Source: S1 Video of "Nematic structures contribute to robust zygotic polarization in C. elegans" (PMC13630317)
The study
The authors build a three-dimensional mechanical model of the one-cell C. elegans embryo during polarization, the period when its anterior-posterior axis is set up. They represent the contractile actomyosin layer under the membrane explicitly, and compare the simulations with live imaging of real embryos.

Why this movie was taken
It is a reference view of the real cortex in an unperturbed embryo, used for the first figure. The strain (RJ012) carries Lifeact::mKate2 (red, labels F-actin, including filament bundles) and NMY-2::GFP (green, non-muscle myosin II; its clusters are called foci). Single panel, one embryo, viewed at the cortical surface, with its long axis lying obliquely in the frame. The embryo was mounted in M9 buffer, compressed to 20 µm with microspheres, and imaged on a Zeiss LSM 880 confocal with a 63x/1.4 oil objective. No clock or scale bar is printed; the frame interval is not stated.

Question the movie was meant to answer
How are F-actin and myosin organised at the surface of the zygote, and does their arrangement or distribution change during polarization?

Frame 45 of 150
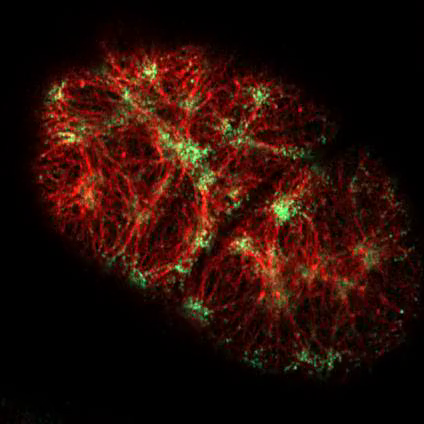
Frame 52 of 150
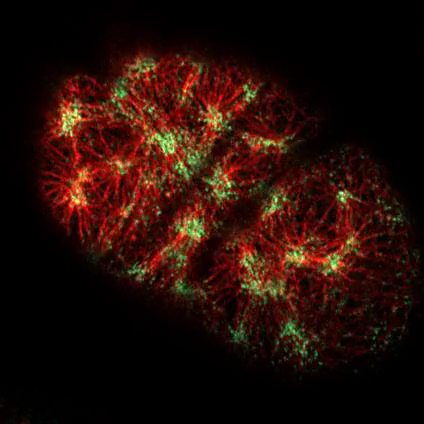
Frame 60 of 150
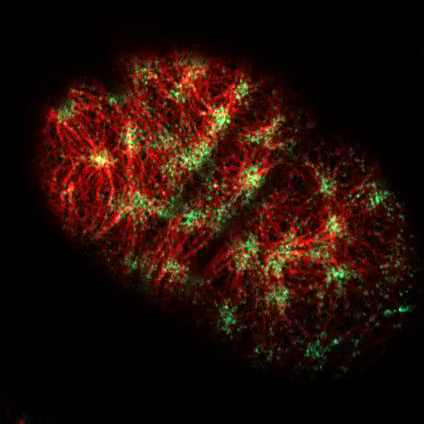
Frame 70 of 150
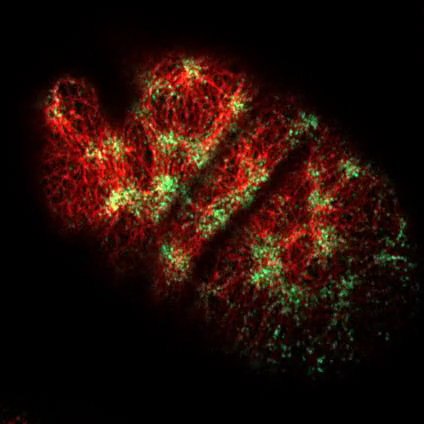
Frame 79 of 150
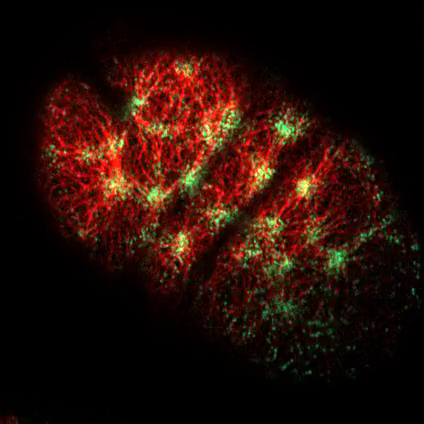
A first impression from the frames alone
Posterior F-actin is lost well before posterior myosin, so the two proteins clear in separate steps. Seen: posterior mesh and bundles become faint by about frames 79-97 while NMY-2 puncta remain abundant; the puncta thin out decisively only around frames 120-132. Established: anterior-directed flow carries actin and myosin together in one network. Inference: passive transport alone should not separate them this much, so reduced posterior actin assembly or bundling, or faster disassembly, probably acts first. Lifeact favours bundles and may miss sparse or short filaments.

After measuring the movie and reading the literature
Actin label clears before myosin behind the front
In one polarizing worm egg the actin label fades from much of the rear half dozens of frames before the myosin specks do, but at the very rear myosin dips first, and because this actin label is known to under-report the rear, the movie cannot show that actin itself is removed first.

When a worm zygote polarizes, its contractile surface layer flows from rear to front. The first reader saw the actin label fade at the rear while myosin specks remained, and proposed that actin is removed first. The test that would settle this, a second actin probe in several embryos, cannot be run: this is one embryo, and no other movie of the paper has an actin marker.

The gap is real, but not quite where it was placed. Myosin stays above half its baseline at least 20 frames longer than actin in 33 of 36 position tests, and less long in 3 of 36. At the far rear the first dip comes the other way round: large myosin foci vanish at frames 46-51, actin halves at 58-61 (3 of 10 positions), and small specks then reappear. Colour mixing, bleaching and focus do not explain the gap.

The late myosin fall is mainly mechanical: flow speeds up and more specks leave the region forward than enter it. It need not be a separate biochemical step.

The reader's transport argument holds: both markers move together in 97 of 100 windows. Different exchange, not different speed, must separate them. What exchanges is less clear. In moving mid-posterior cortex, actin loses signal in 15 of 15 windows at frames 52-60 while myosin is flat. That favours the reader, but soon afterwards myosin loses too, and later it loses more. My own idea, that new rear cortex makes specks locally and is labelled late by the actin probe, also fared only moderately. Specks mostly arrive from beyond the visible rear edge, and the delayed actin gain exceeds its pre-polarization level only after frame 75. Because the actin front nearly stalls from frame 79 to 103 with the myosin front 24-33 pixels behind, a modest offset looks like a long delay.

The probe is a serious concern. PMC6679585 found that LifeAct::mKate segregates to the anterior and labels posterior structures poorly. A moesin probe showed actin moving with kinetics similar to myosin, though its authors also inferred weaker posterior assembly. The source authors avoided LifeAct for measuring flow.

I found no report of the lag in the source text or in Figure R1; Fig 1A could not be opened. PMC5117871 already images this label with myosin. What is new is a measured offset in one embryo, cause unknown.

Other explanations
1. True early loss of posterior F-actin, as the reader proposed: about 0.25 as main cause. For: in moving material at s = 70-110, frames 52-60, actin has net loss in 15 of 15 windows while myosin is flat (9 of 15 positive). PMC2323969 infers reduced posterior assembly with a moesin probe. Against: the lead is brief, since myosin also has net loss in 22 of 25 windows in frames 60-75 and on average loses more than actin afterwards. Myosin drops first at s = 160-180. The moesin study says F-actin becomes anterior "with similar kinetics as NMY-2::GFP". Probe turnover could mimic it.
2. Purely a Lifeact::mKate2 artefact: about 0.1. For: checks. Not testable here.
3. Bleaching, defocus, display or bleed-through: about 0.05. Against: checks.
4. Different transport speeds: below 0.03. Against: 97 of 100 windows.

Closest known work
Nearest: PMC6679585 (Hirani 2019, opened). Same kind of probe and stage: LifeAct::mKate segregates anteriorly and under-labels the posterior. No myosin timing; identity with this transgene not confirmed.
PMC5117871 (Reymann 2016, opened): source of SWG001, the Lifeact::mKate2 parent; images it with NMY-2::GFP, plots both along the axis at pseudocleavage, shows the cleared zone. No clearing order in passages read; plots not viewable.
PMC2323969 (Velarde 2007, opened): moesin probe, kinetics similar to NMY-2, persistent posterior actin puncta, assembly inferred to fall posteriorly.
PMC5354522 (opened): pulsed posterior NMY-2. PMC7279410 (opened): review, no lag seen. Munro 2004 not opened.
Left as new: only the measured lag and front offset in one embryo.

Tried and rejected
Withdrawn after testing: strong local renewal of puncta (budget about 40 gained against 264 exported), and "moving material shows no actin loss" (36 of 40 windows lose actin at s = 70-110, frames 52-75). Rejected: frozen frames, bleaching and defocus, colour bleed-through as cause (crosstalk 0-0.7), different speeds. Single-punctum lifetimes not attempted: frame-to-frame linking only 48-58% against 16-21% at random. Net-source estimates are one-dimensional, ignore lateral motion, and use overlapping windows; the budget is insensitive to birth and death that balance.

